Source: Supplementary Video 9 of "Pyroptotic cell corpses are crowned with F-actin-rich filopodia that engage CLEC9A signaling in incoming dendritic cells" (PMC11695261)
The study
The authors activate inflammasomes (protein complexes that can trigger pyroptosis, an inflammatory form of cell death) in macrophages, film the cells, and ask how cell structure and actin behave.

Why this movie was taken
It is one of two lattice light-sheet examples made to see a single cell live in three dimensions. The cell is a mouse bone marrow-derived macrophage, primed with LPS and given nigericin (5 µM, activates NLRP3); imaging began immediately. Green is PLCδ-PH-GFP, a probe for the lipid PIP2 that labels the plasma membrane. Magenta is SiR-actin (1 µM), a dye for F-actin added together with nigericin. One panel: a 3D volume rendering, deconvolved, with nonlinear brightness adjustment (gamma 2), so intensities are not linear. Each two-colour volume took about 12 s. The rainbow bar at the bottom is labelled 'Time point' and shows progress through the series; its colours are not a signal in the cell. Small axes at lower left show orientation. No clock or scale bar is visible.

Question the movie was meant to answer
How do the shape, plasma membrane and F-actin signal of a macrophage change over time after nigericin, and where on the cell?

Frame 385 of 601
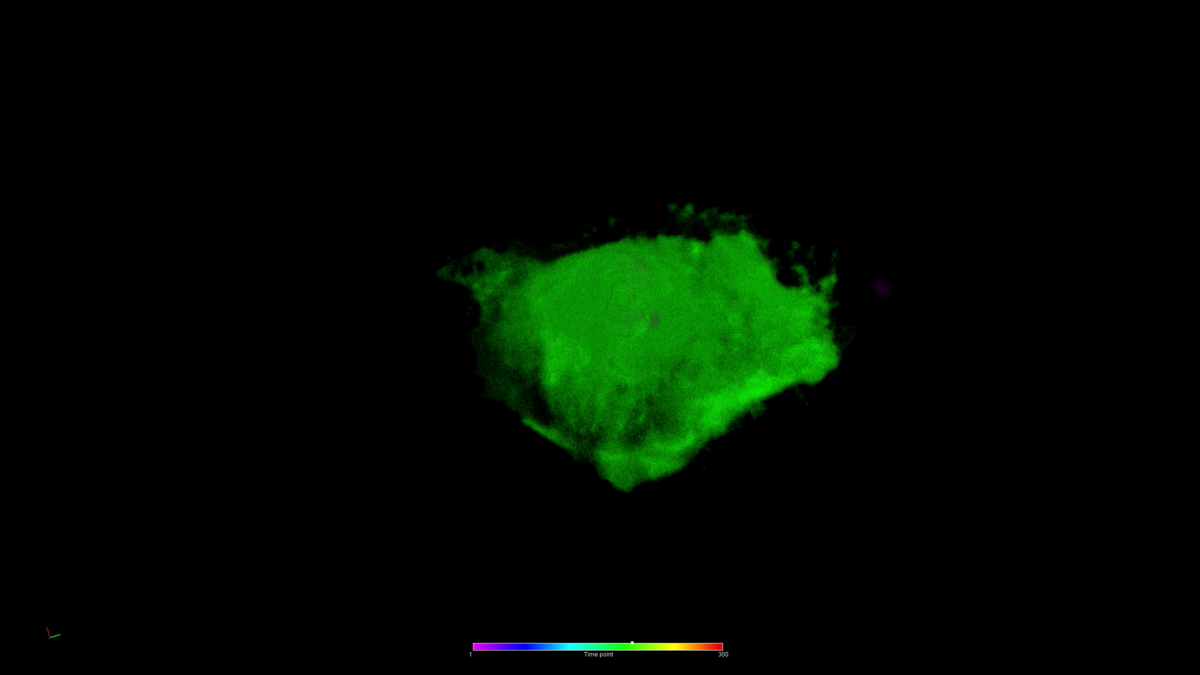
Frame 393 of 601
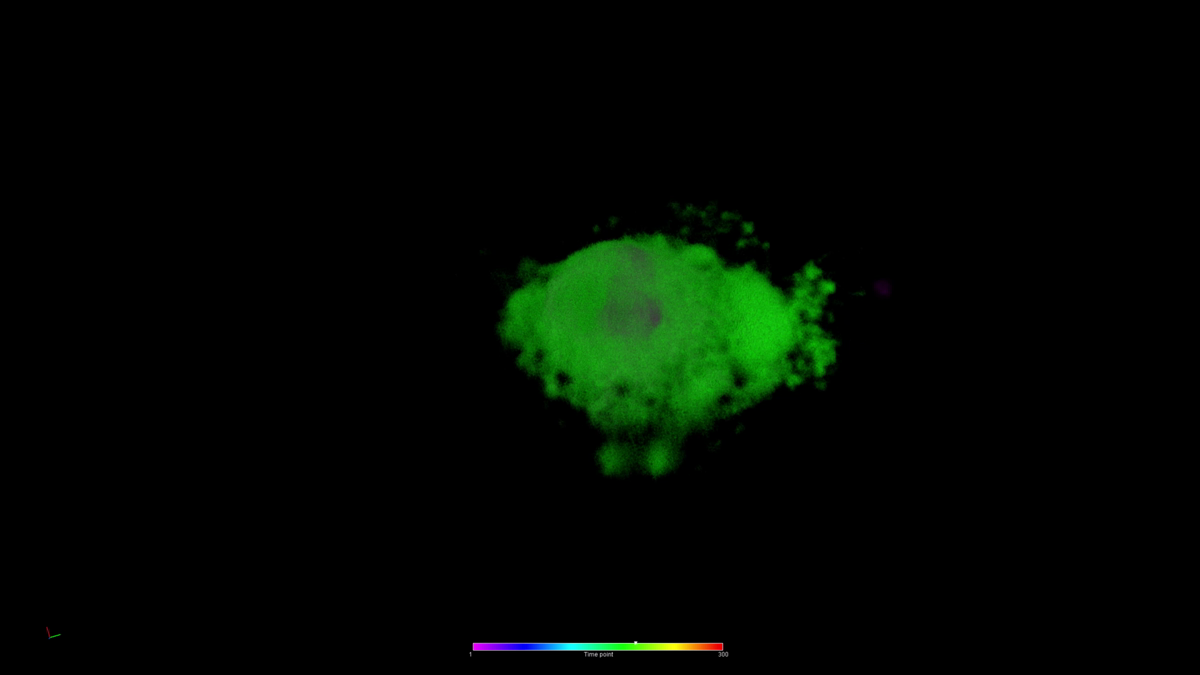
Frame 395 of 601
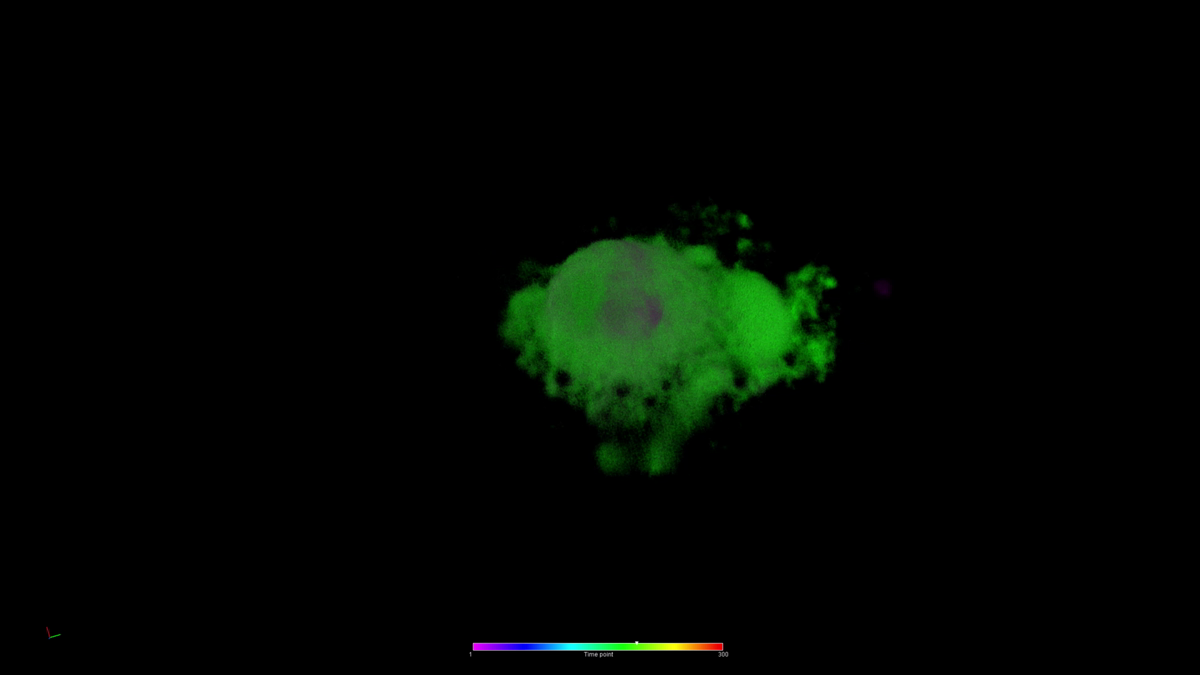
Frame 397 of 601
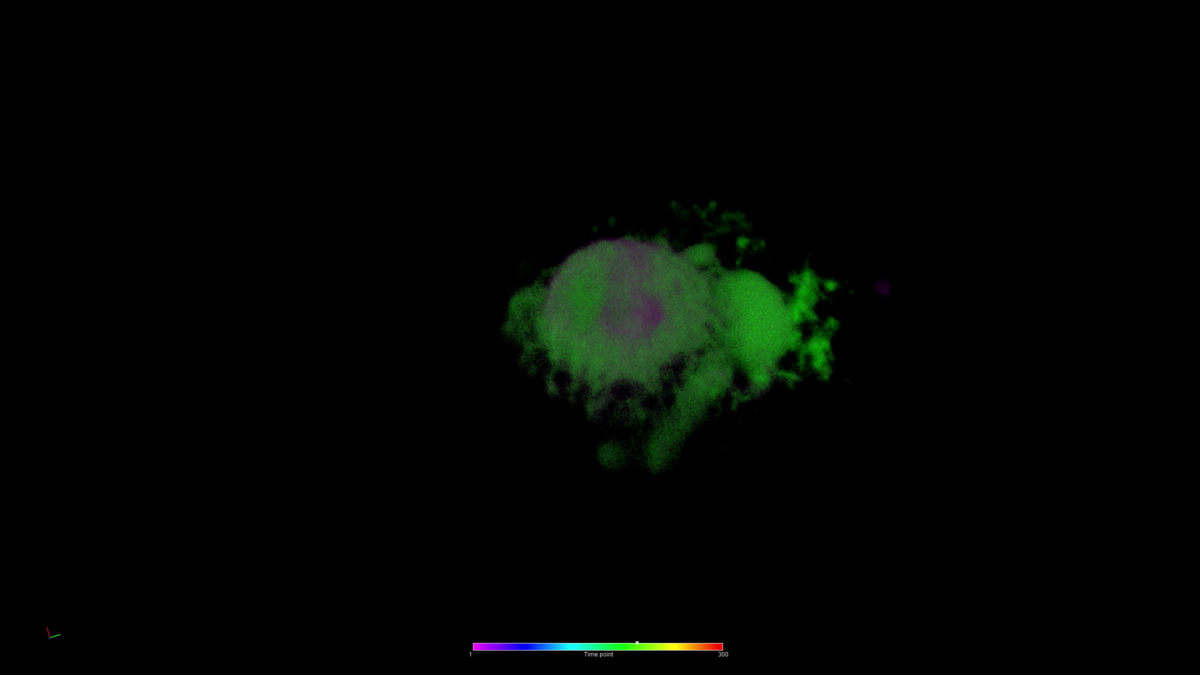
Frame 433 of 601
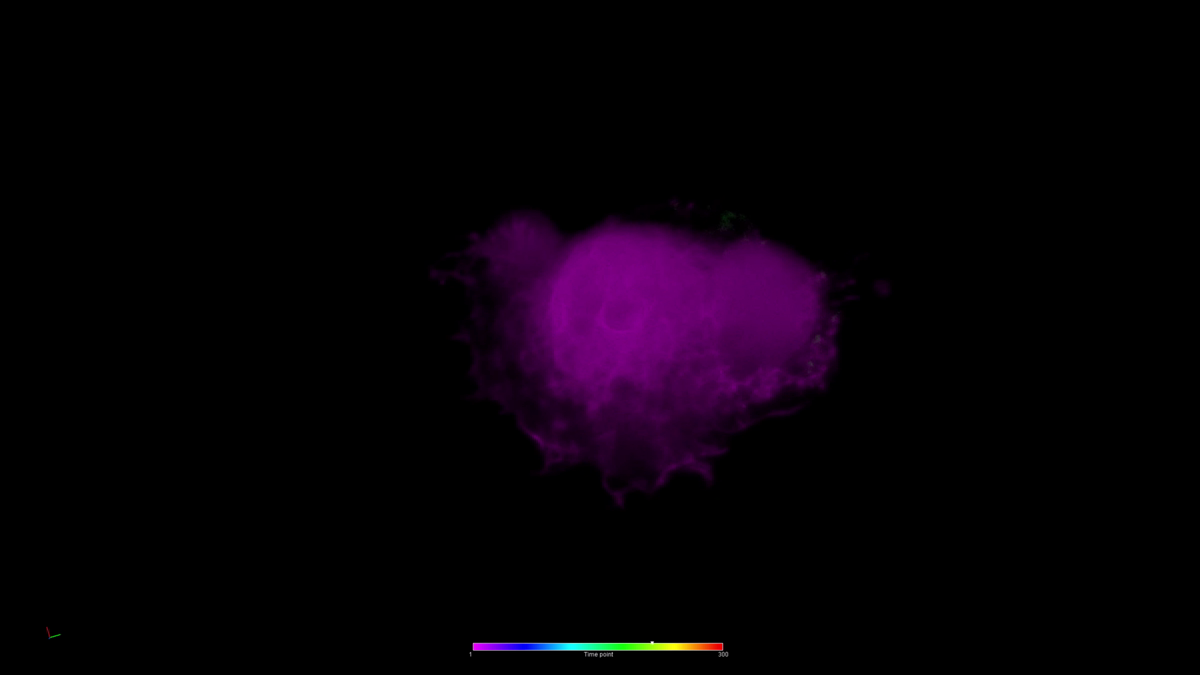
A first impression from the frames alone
Abrupt switch from broad ruffling to many fine spikes just before membrane failure. Seen: after about 38 min of continuous sheet and ruffle cycling, the cell sprouts a dozen or more spikes almost at once (notes: within about one volume). Some extend beyond the preceding outline. Probe loss from the margin accompanies this, and body-wide probe loss follows one to two minutes later. Inference: one cell-wide signal, perhaps calcium entry or PIP2 hydrolysis, may halt Arp2/3-driven sheets and favour linear filaments. Spikes outside the old edge argue against retraction fibres alone. This could be an early, readable sign that the cell is committed to lysis.

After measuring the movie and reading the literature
Dying macrophage sprouts spikes just before bursting
In this one filmed cell, a dying macrophage changes within one imaging volume from smooth, ruffling edges to thin spikes and bursts about ten volumes later; the event is real, but it is already the main result of the source paper, which ties such spikes to calcium entry through gasdermin D pores.

The deciding tests of cause cannot be run here: this movie has no calcium signal, no actin signal before the membrane fails, and no second membrane marker. What can be checked is the shape change, in one cell.

That change is real. Up to frame 377 the nigericin-treated macrophage has a smooth margin with broad sheets and rounded bulges. One volume later, at frame 379, thin spikes appear on several sides, and by 381-383 they surround most of the margin by eye. Thin objects go from 5 to 12 to 17; the highest earlier value was 11, so the sustained rise matters more than the first step. Outline roughness rises in that same volume at four thresholds. Margin loss begins at once, and whole-cell probe loss follows about ten volumes later.

Three things weigh against the first reader. Only two or three green objects leave the area the cell had ever covered, and the count beyond recent outlines is no higher than at quiet times, so some of the fringe may be retraction remnants. The '38 minutes' is unsafe: Methods gives 12 s per volume, while printed times for this cell in Fig. 4a(ii) imply 3.2 s, putting the switch at about 10 or 38 minutes. And a clear switch appears in only one of three other membrane movies: Video 3 goes from 0 to 8 spikes in one frame, Video 4 is spiky from the start, and the count in Video 8 rises to 10 and falls back to 3.

The event is the source paper's central result: ruffling stops, projections nucleate and grow, the cell ruptures (labelled in Fig. 1a). Some of the reader's proposed checks are there: calcium rises before filopodia, EGTA or Gsdmd loss suppresses them, GSDMD-NT is enough, NINJ1 is not needed. Simultaneous fast imaging of calcium, actin and membrane, and formin or Arp2/3 inhibition, did not appear in what I read. Gsdmd-/- cells in sampled frames rarely brighten or rupture but often have spiky edges, which the paper attributes to retraction fibres in apoptotic cells.

So the calcium half of the interpretation rests on the paper; the Arp2/3-to-formin switch and PIP2 hydrolysis are untested. Spikes as commitment to lysis is contradicted as a rule, because sublytic and Ninj1-/- cells make them too. A whole-cell calcium-driven actin reset is known elsewhere.

Verdict: real in this cell, about 75% likely to be mostly the paper's pyroptotic filopodia, and not new.

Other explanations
1. Retraction fibres left as the sheet withdraws: about 40% that they form part of the fringe, mainly the top, where remnants stay inside the old outline; about 8% as the whole account. For: the null test in a check and simultaneous area loss. Against: 2-3 objects lie outside every earlier footprint, and Video 3 filopodia lengthen from a nearly stationary edge.
2. Spikes already present but hidden in ruffles or by gamma: about 10%. Against: smooth edges after gamma is undone and a step at four thresholds. For: actin is not visible before permeabilisation; the deciding test, a second membrane marker, cannot be run.
3. Rendering, splice or frame-jump artefact: about 2%. Against: frame-to-frame change is 0.60-0.65 before and 0.65 and 0.74 at 379 and 381, with no display step.
4. PIP2 hydrolysis or probe release as the cause of early margin loss: cannot tell, about 25% contribution. Thinning, withdrawal or leakage would look the same with this probe.

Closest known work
Nearest: PMC11695261 (source, opened): same cells, stimulus and event; ruffles stop, filopodia nucleate, then rupture; GSDMD- and Ca2+-dependent. Differs only in that Video 9 is not itself used to show the switch. Left as new: nothing beyond one cell's short spike-to-rupture interval, on an unresolved clock.
PMC5140269 (opened, passages): calcium influx causes an INF2-driven actin reset with cortical actin loss within about 60 s in many cell types, also after membrane perforation; perinuclear, reversible, not pyroptotic filopodia.
PMC13345548 (opened, passages): GSDMD pore calcium influx leads to calpain cleavage of ALIX; no filopodia in the passages returned.
PMC7882613 (abstract only): losing Arp2/3 abolishes lamellipodia and ruffling; title reports more filopodia; not death.
PMC8375126 (abstract only): lattice light-sheet segmentation of macrophage ruffles and filopodia; no death switch in the abstract.

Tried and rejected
Artefact by threshold or gamma: rejected. Splice or display step: rejected. Excess of objects beyond recent outlines: not above null; only 2-3 exceed all earlier footprints. Clean count step in Video 4: not found. Sustained count step in Video 8: not found, 10 falls to 3. A first crop of the right margin missed the cell and was redone. Overlap of GFP spikes with later SiR-actin: measured without a chance level, so not relied on. Calcium movies were inspected, not quantified. Five searches found no other paper on pyroptotic filopodia.

